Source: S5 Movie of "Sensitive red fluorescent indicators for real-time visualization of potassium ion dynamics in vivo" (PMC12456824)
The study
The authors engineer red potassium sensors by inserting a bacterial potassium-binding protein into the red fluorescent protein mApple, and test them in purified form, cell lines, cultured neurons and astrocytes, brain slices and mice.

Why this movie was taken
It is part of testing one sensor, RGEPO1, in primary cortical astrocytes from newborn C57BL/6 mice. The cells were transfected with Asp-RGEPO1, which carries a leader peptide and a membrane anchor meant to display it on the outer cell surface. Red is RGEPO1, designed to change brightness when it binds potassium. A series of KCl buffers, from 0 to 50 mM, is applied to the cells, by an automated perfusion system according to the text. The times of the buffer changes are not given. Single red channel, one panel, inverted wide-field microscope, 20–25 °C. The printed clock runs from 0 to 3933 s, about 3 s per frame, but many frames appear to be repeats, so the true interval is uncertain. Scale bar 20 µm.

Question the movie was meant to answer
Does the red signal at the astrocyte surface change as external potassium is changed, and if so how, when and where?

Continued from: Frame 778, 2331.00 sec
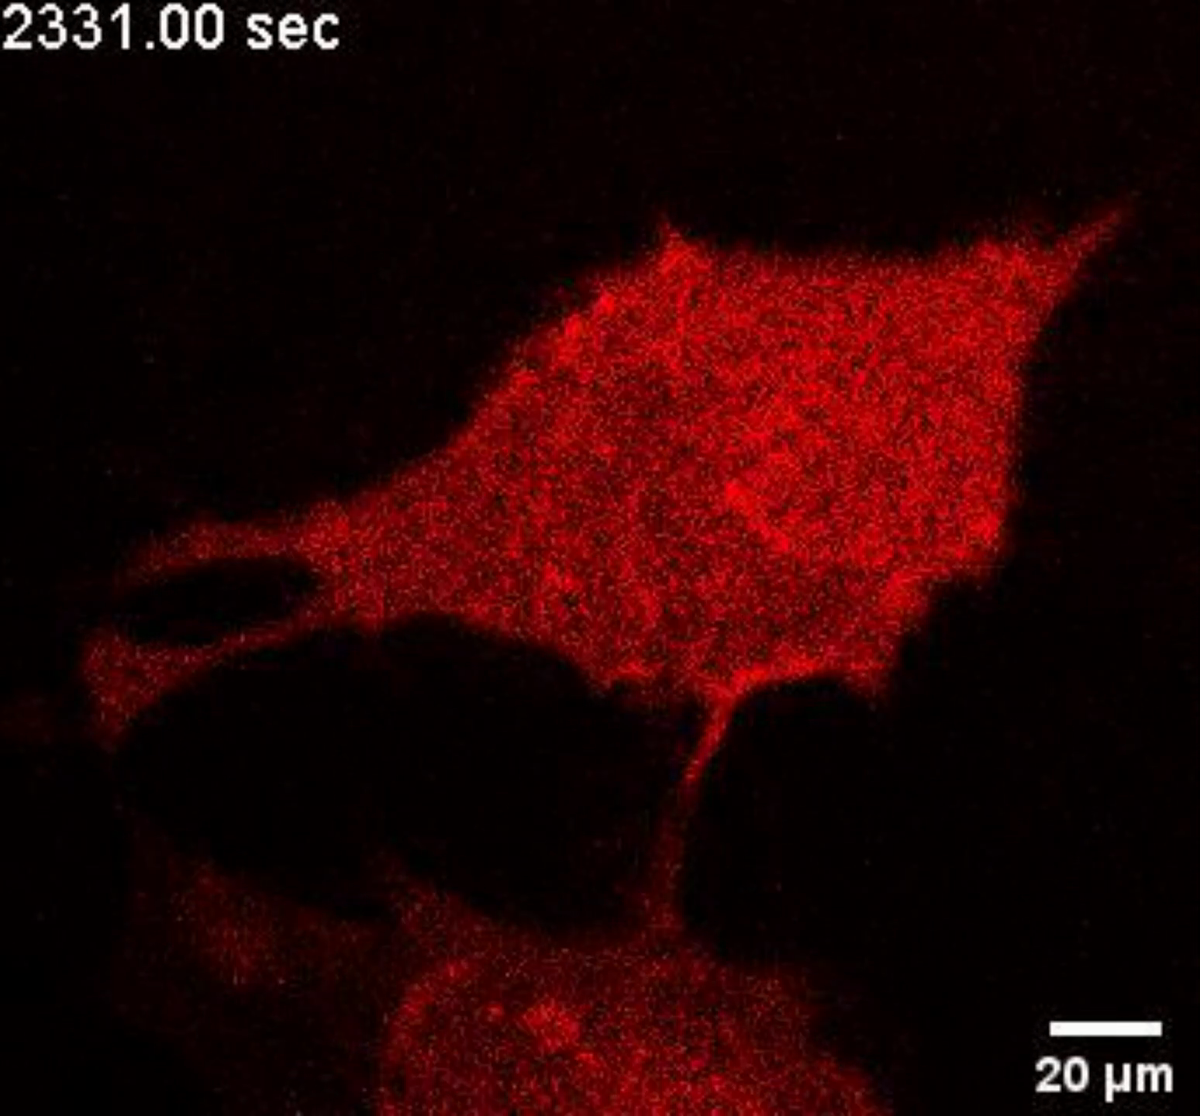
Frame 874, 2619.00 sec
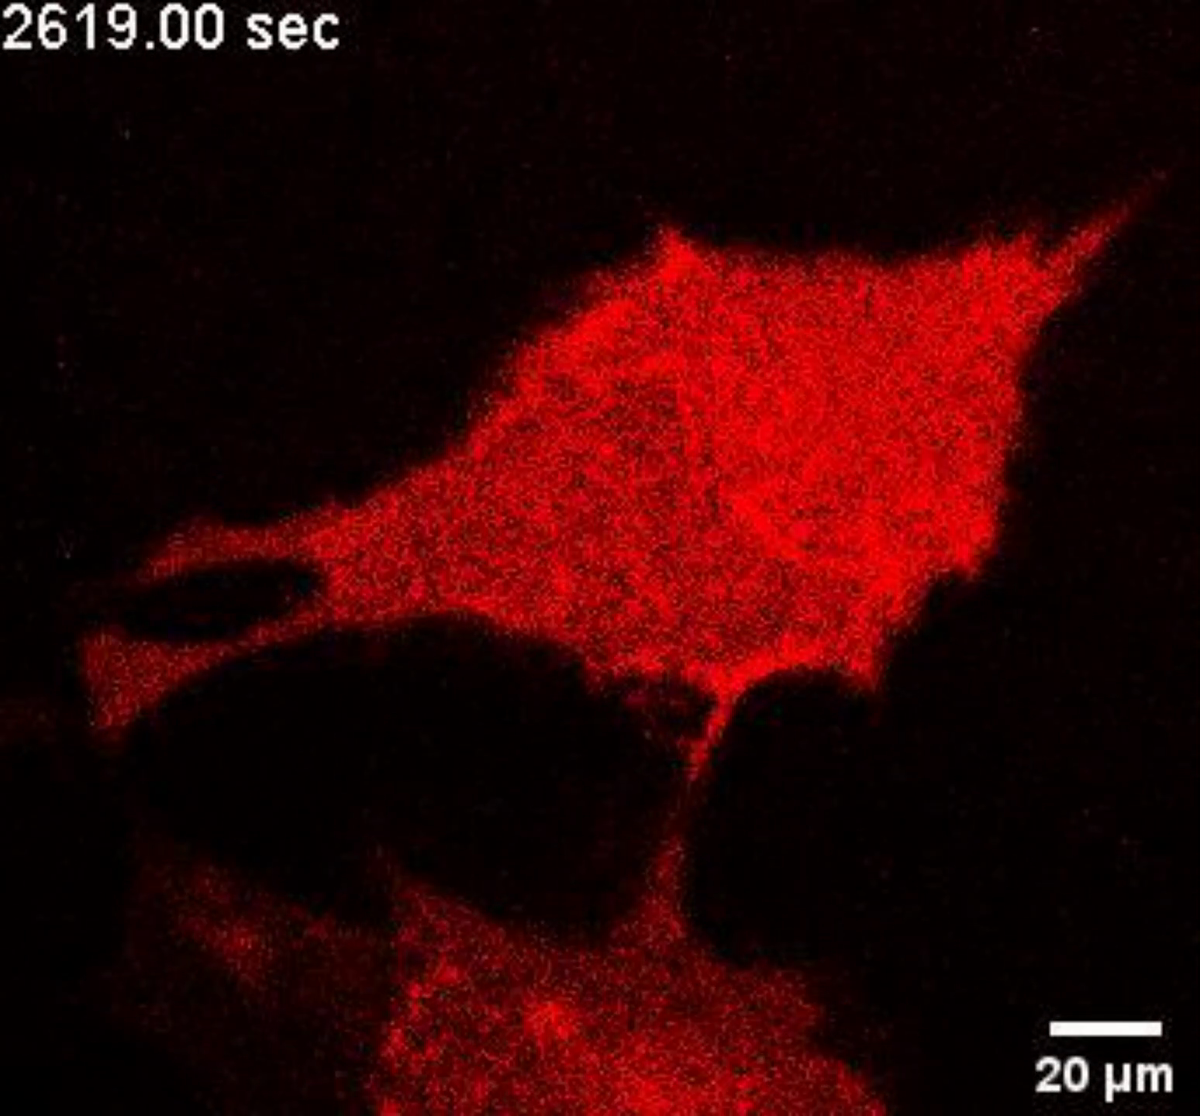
RGEPO1 reports another sustained rise in potassium binding, though no buffer switch is marked here. After the dip at 2331 s its signal is back at 2340 s, climbs to about 2385 s and then stays level to 2619 s, about 13% above the 8 mM plateau, while the cell-free background holds steady. The upturn at 2313 to 2322 s was probably its start. This fits an unmarked buffer step, or late mixing, followed by a new binding equilibrium, so the sensor was not saturated at 8 mM.

The astrocyte's body, its left-hand processes and the neighbouring sheet all gain by about the same factor. The region around the presumed nucleus is brightest, probably because more membrane, or internal sensor, lies in the light path there, but it does not respond more.

The astrocyte's margin remodels. The gap beside the base of the process toward the neighbour widens by about 2520 s, and the upper left-hand branch thins from about 2480 s while the rest of the cell stays bright, so membrane is probably withdrawing there. Overall spread falls only slightly.

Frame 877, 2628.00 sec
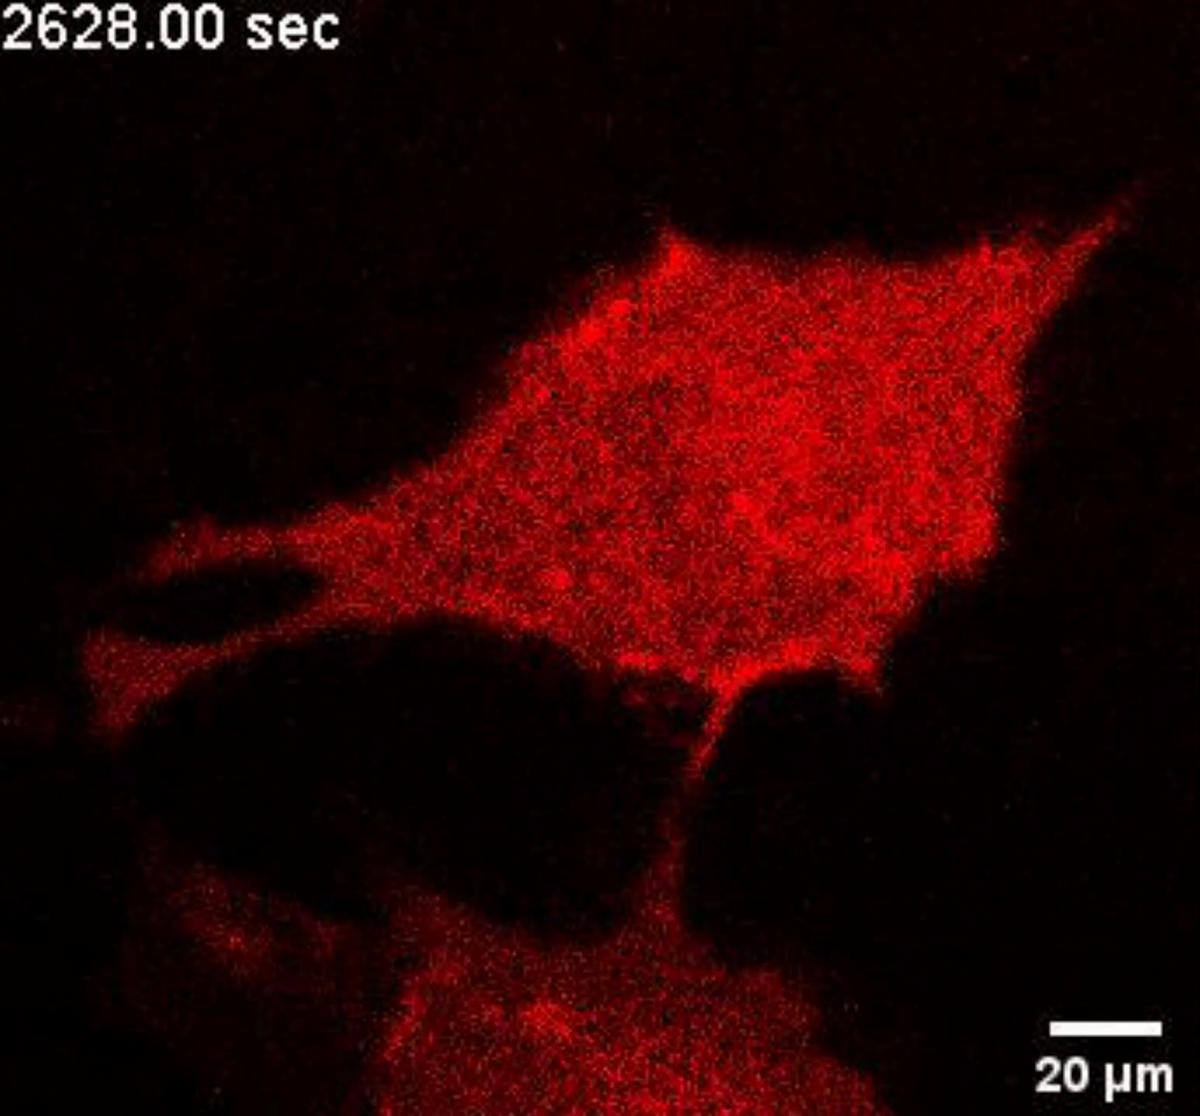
RGEPO1 dims by about 15% across the astrocyte's body at 2628 s, and the neighbouring sheet dims too. Surface sensor could release potassium this fast if the bath fell, but the cell-free background sinks in the same frame, as in earlier one-frame dips, so a lapse in detection or focus is more likely and the bound fraction is probably unchanged. A washout would have to keep lowering the signal.

A compact spot in the lower cell body, probably the vesicle or fold followed earlier, and patches along the upper-left margin stand out while the body is dim. The streak beside the presumed nucleus stays in place, as expected for a stable fold or perinuclear membrane.

The gap beside the process base remains, with only faint, broken signal across it, which fits very thin or retracting membrane. The astrocyte otherwise keeps its spread, with no visible swelling.

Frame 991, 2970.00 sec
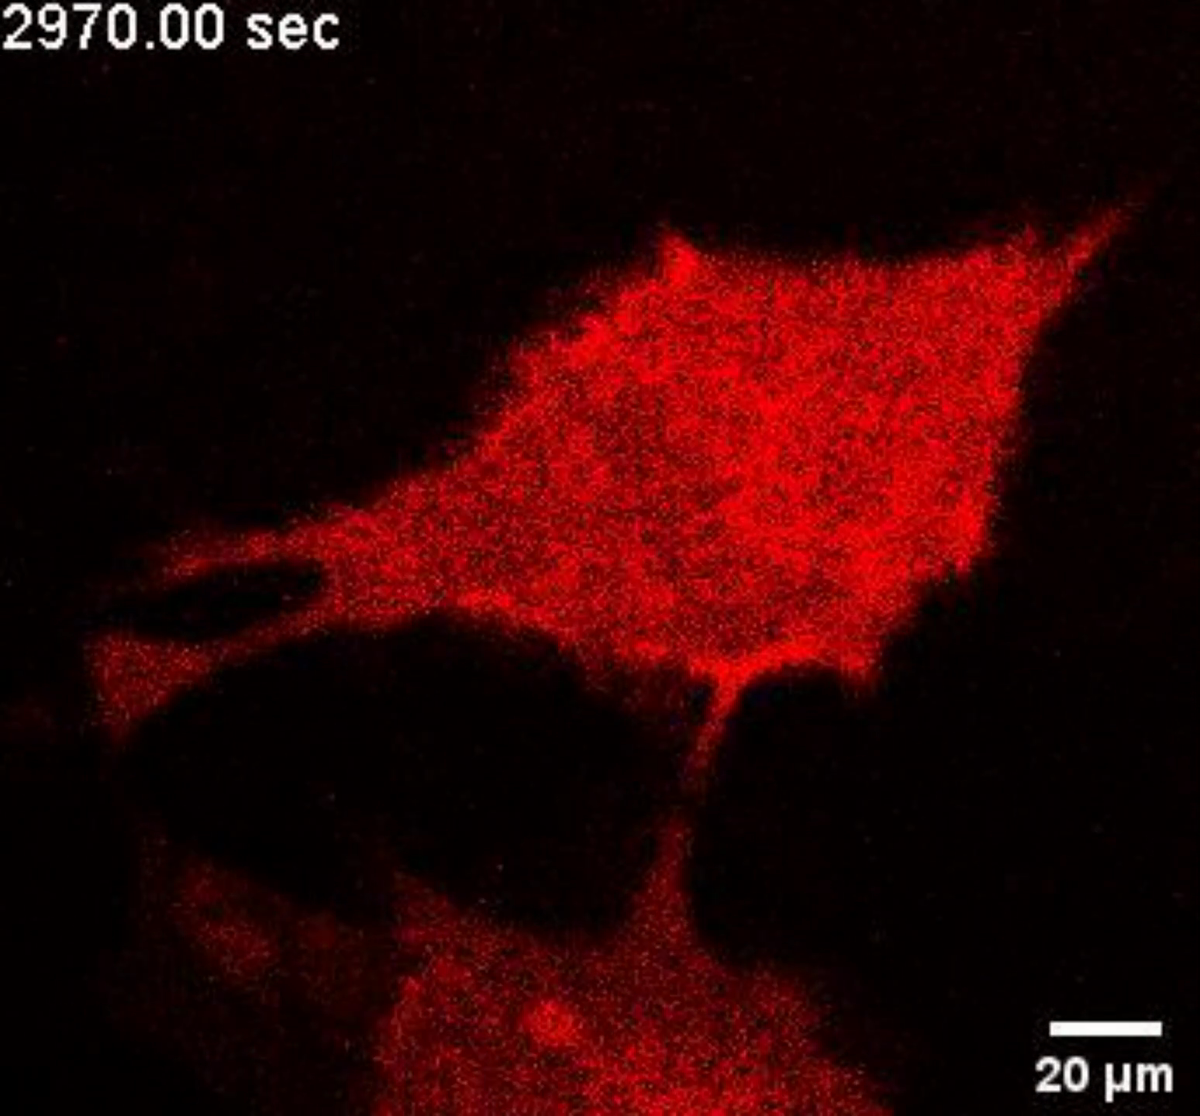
RGEPO1 reports a further step of potassium binding after the bath is marked as switching to 20 mM KCl at 2637 s. The signal is back at its previous level by then, stays there to about 2700 s, then sinks for a few frames around 2727 s together with the cell-free background. It comes out of this dip by 2754 s about 8% higher and stays level to 2961 s. The same kind of background dip came just before the rise after the 8 mM mark, so it may accompany the arrival of new buffer in the chamber. The gain is small because the sensor is nearing saturation, helped by some compression of the brightest areas; the dimmer neighbouring sheet gains more, about 12%. The drop at 2970 s is a single frame that also dims the sheet and background, so it is not washout.

The astrocyte's upper-left margin becomes serrated, and the tip of its upper left-hand branch draws back by about 3 µm and thins, so slow retraction is probably under way. Diffuse, faint signal across the gap beside the process base suggests that thin membrane persists. No swelling is evident.

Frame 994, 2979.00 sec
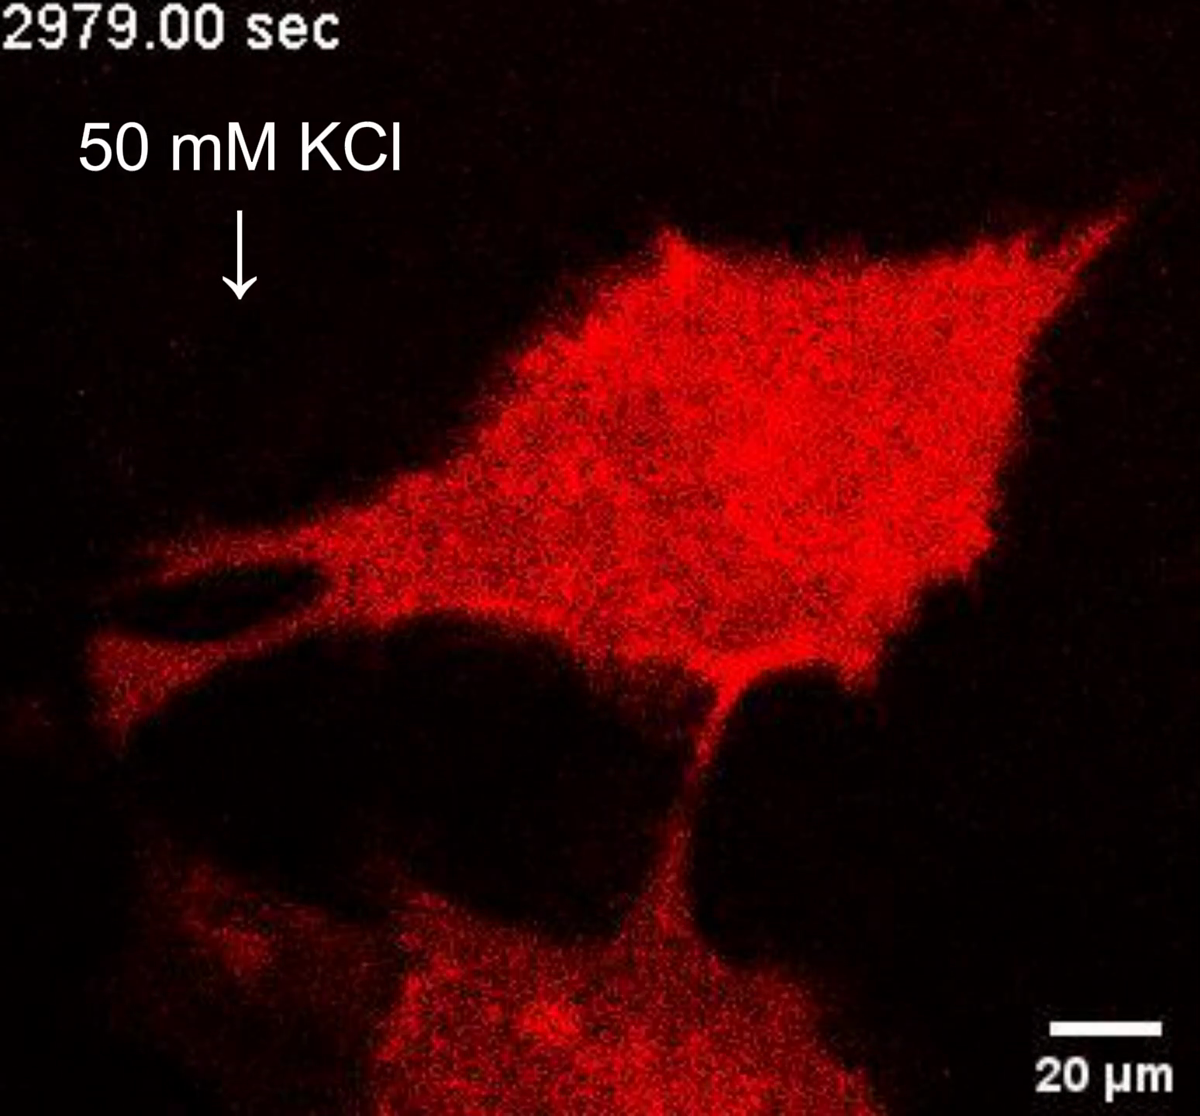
RGEPO1 returns to its 20 mM plateau as the bath is marked as switching to 50 mM KCl, so this is not a response to the new step. The gain over these 9 s only undoes the one-frame dip at 2970 s; the neighbouring sheet and the cell-free background recover by the same token, and the level matches that of 2925 to 2961 s. After the 8 and 20 mM marks the signal took more than a minute to rise, although the sensor itself can probably bind within seconds.

The marks at 0.5, 1.5, 8, 20 and now 50 mM show an ascending series. Fifty millimolar is far above normal brain levels, approaching those of spreading depolarization, and should strongly depolarize the astrocyte. If the sensor is already mostly bound, little room is left for a further rise, and the brightest central area is also close to the top of the display range.

The upper-left margin looks fuller than in the dim frame, but its serrations and the thinned branch remain. No swelling is evident.

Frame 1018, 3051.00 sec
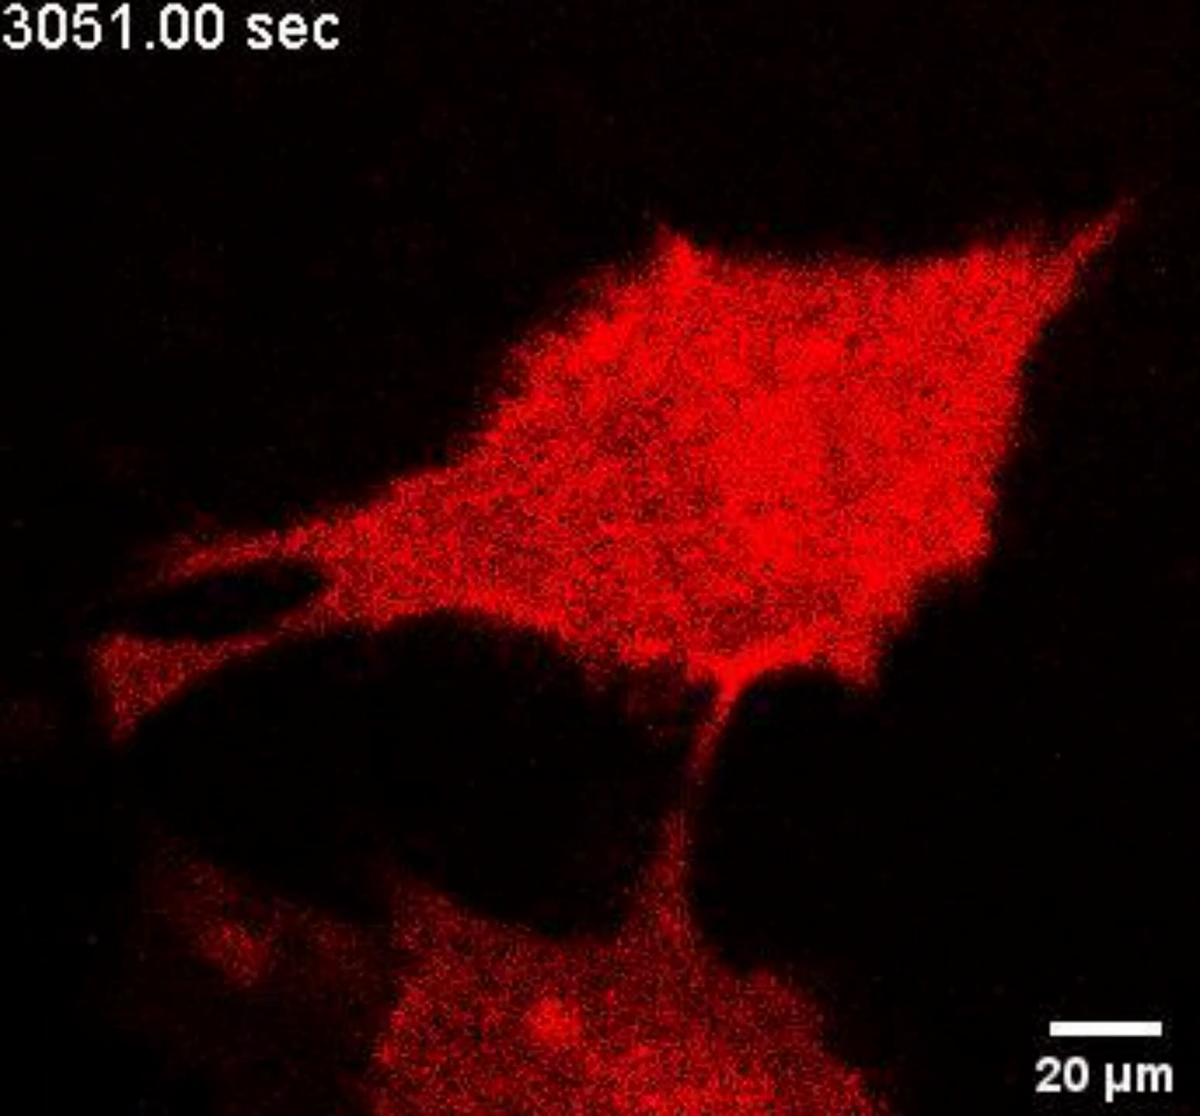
RGEPO1 shows no clear further potassium binding at the astrocyte in the 72 s after the 50 mM mark. Its signal holds its earlier level to 3024 s apart from a one-frame dip at 3015 s, then sits slightly lower to 3051 s. Over these last frames the cell-free background sinks by about a third, as it did just before the rises after the 8 and 20 mM marks. Detection is therefore reduced, and the astrocyte, down by only 2 to 4%, may already be holding more potassium than it appears to.

Two explanations remain for the lack of an open rise. The new buffer may only now be reaching the membrane, as the timing of the earlier steps suggests, or the sensor may be near saturation. The left-hand processes and neighbouring sheet, which have room to brighten, do not rise either, so this is not just a bright cell reaching the display limit.

If 50 mM potassium has arrived, it should depolarize the astrocyte strongly and drive ion and water uptake. However, no swelling is visible.

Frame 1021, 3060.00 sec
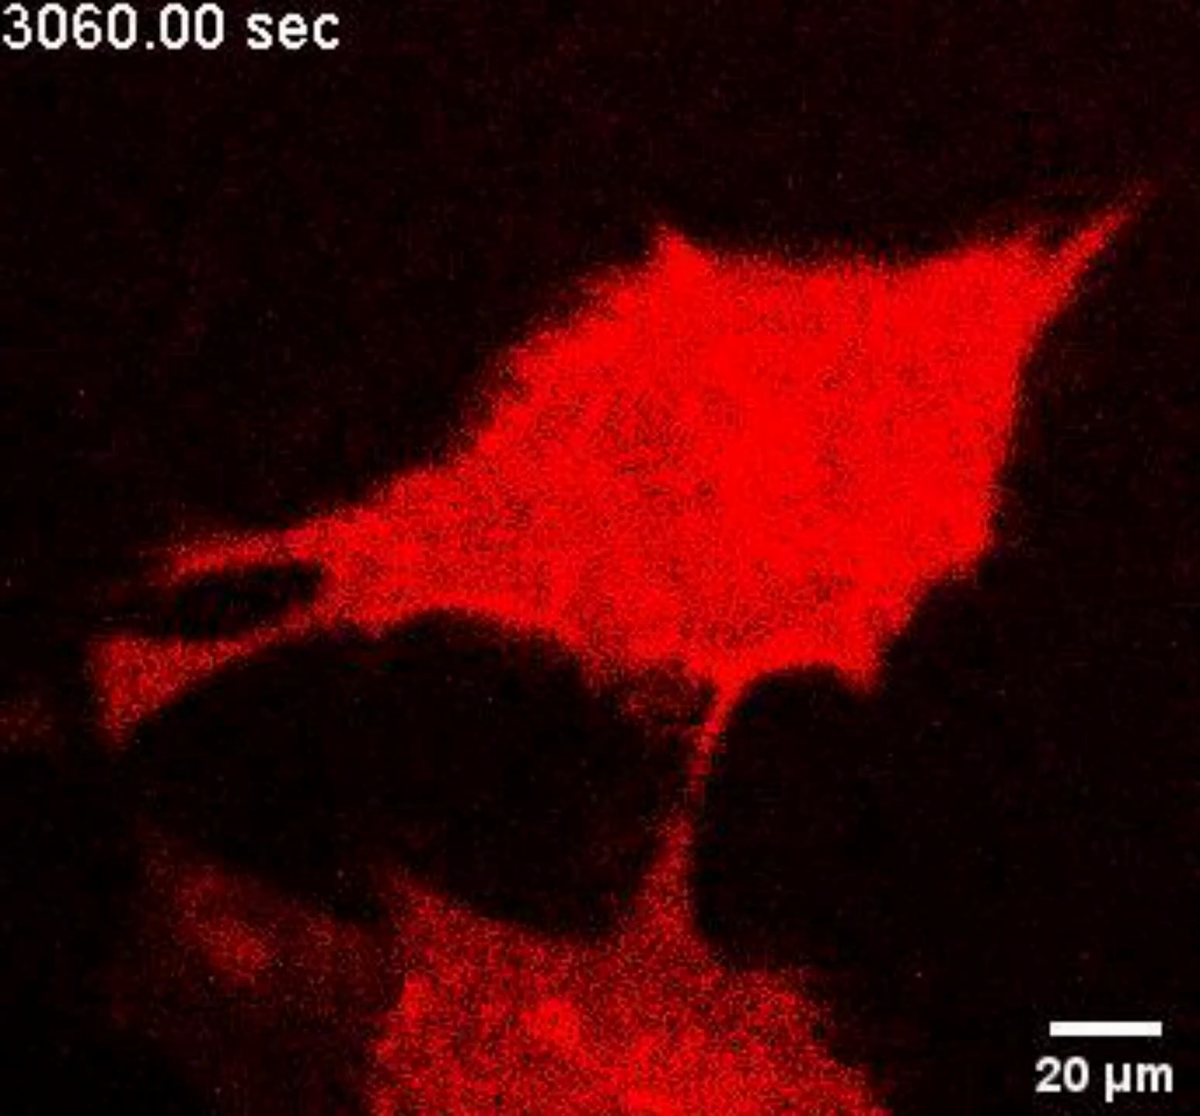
RGEPO1 brightens abruptly across the whole astrocyte between 3051 and 3060 s, about 81 s after the 50 mM mark. This could be the delayed arrival of high potassium at the membrane. The timing fits, since the rises after the 8 and 20 mM marks became clear about 75 to 120 s after them, and both emerged from a dip in the cell-free background like the one just seen. Sensor across an exposed surface should brighten together, as the cell body, left-hand processes and neighbouring sheet do here.

However, the cell-free background more than doubles in this frame, well above its usual level, as in the one-frame jumps at 783 and 999 s, so a change in illumination or detection explains part of the gain. Only a rise that holds once the background is dark again would show that the sensor was not saturated at 20 mM; much of the central body is now close to the display maximum, so the dimmer left-hand processes and sheet are the better guides.

Faint membrane shows again beside the process base, supporting thin, persistent membrane rather than complete retraction. No swelling is evident.

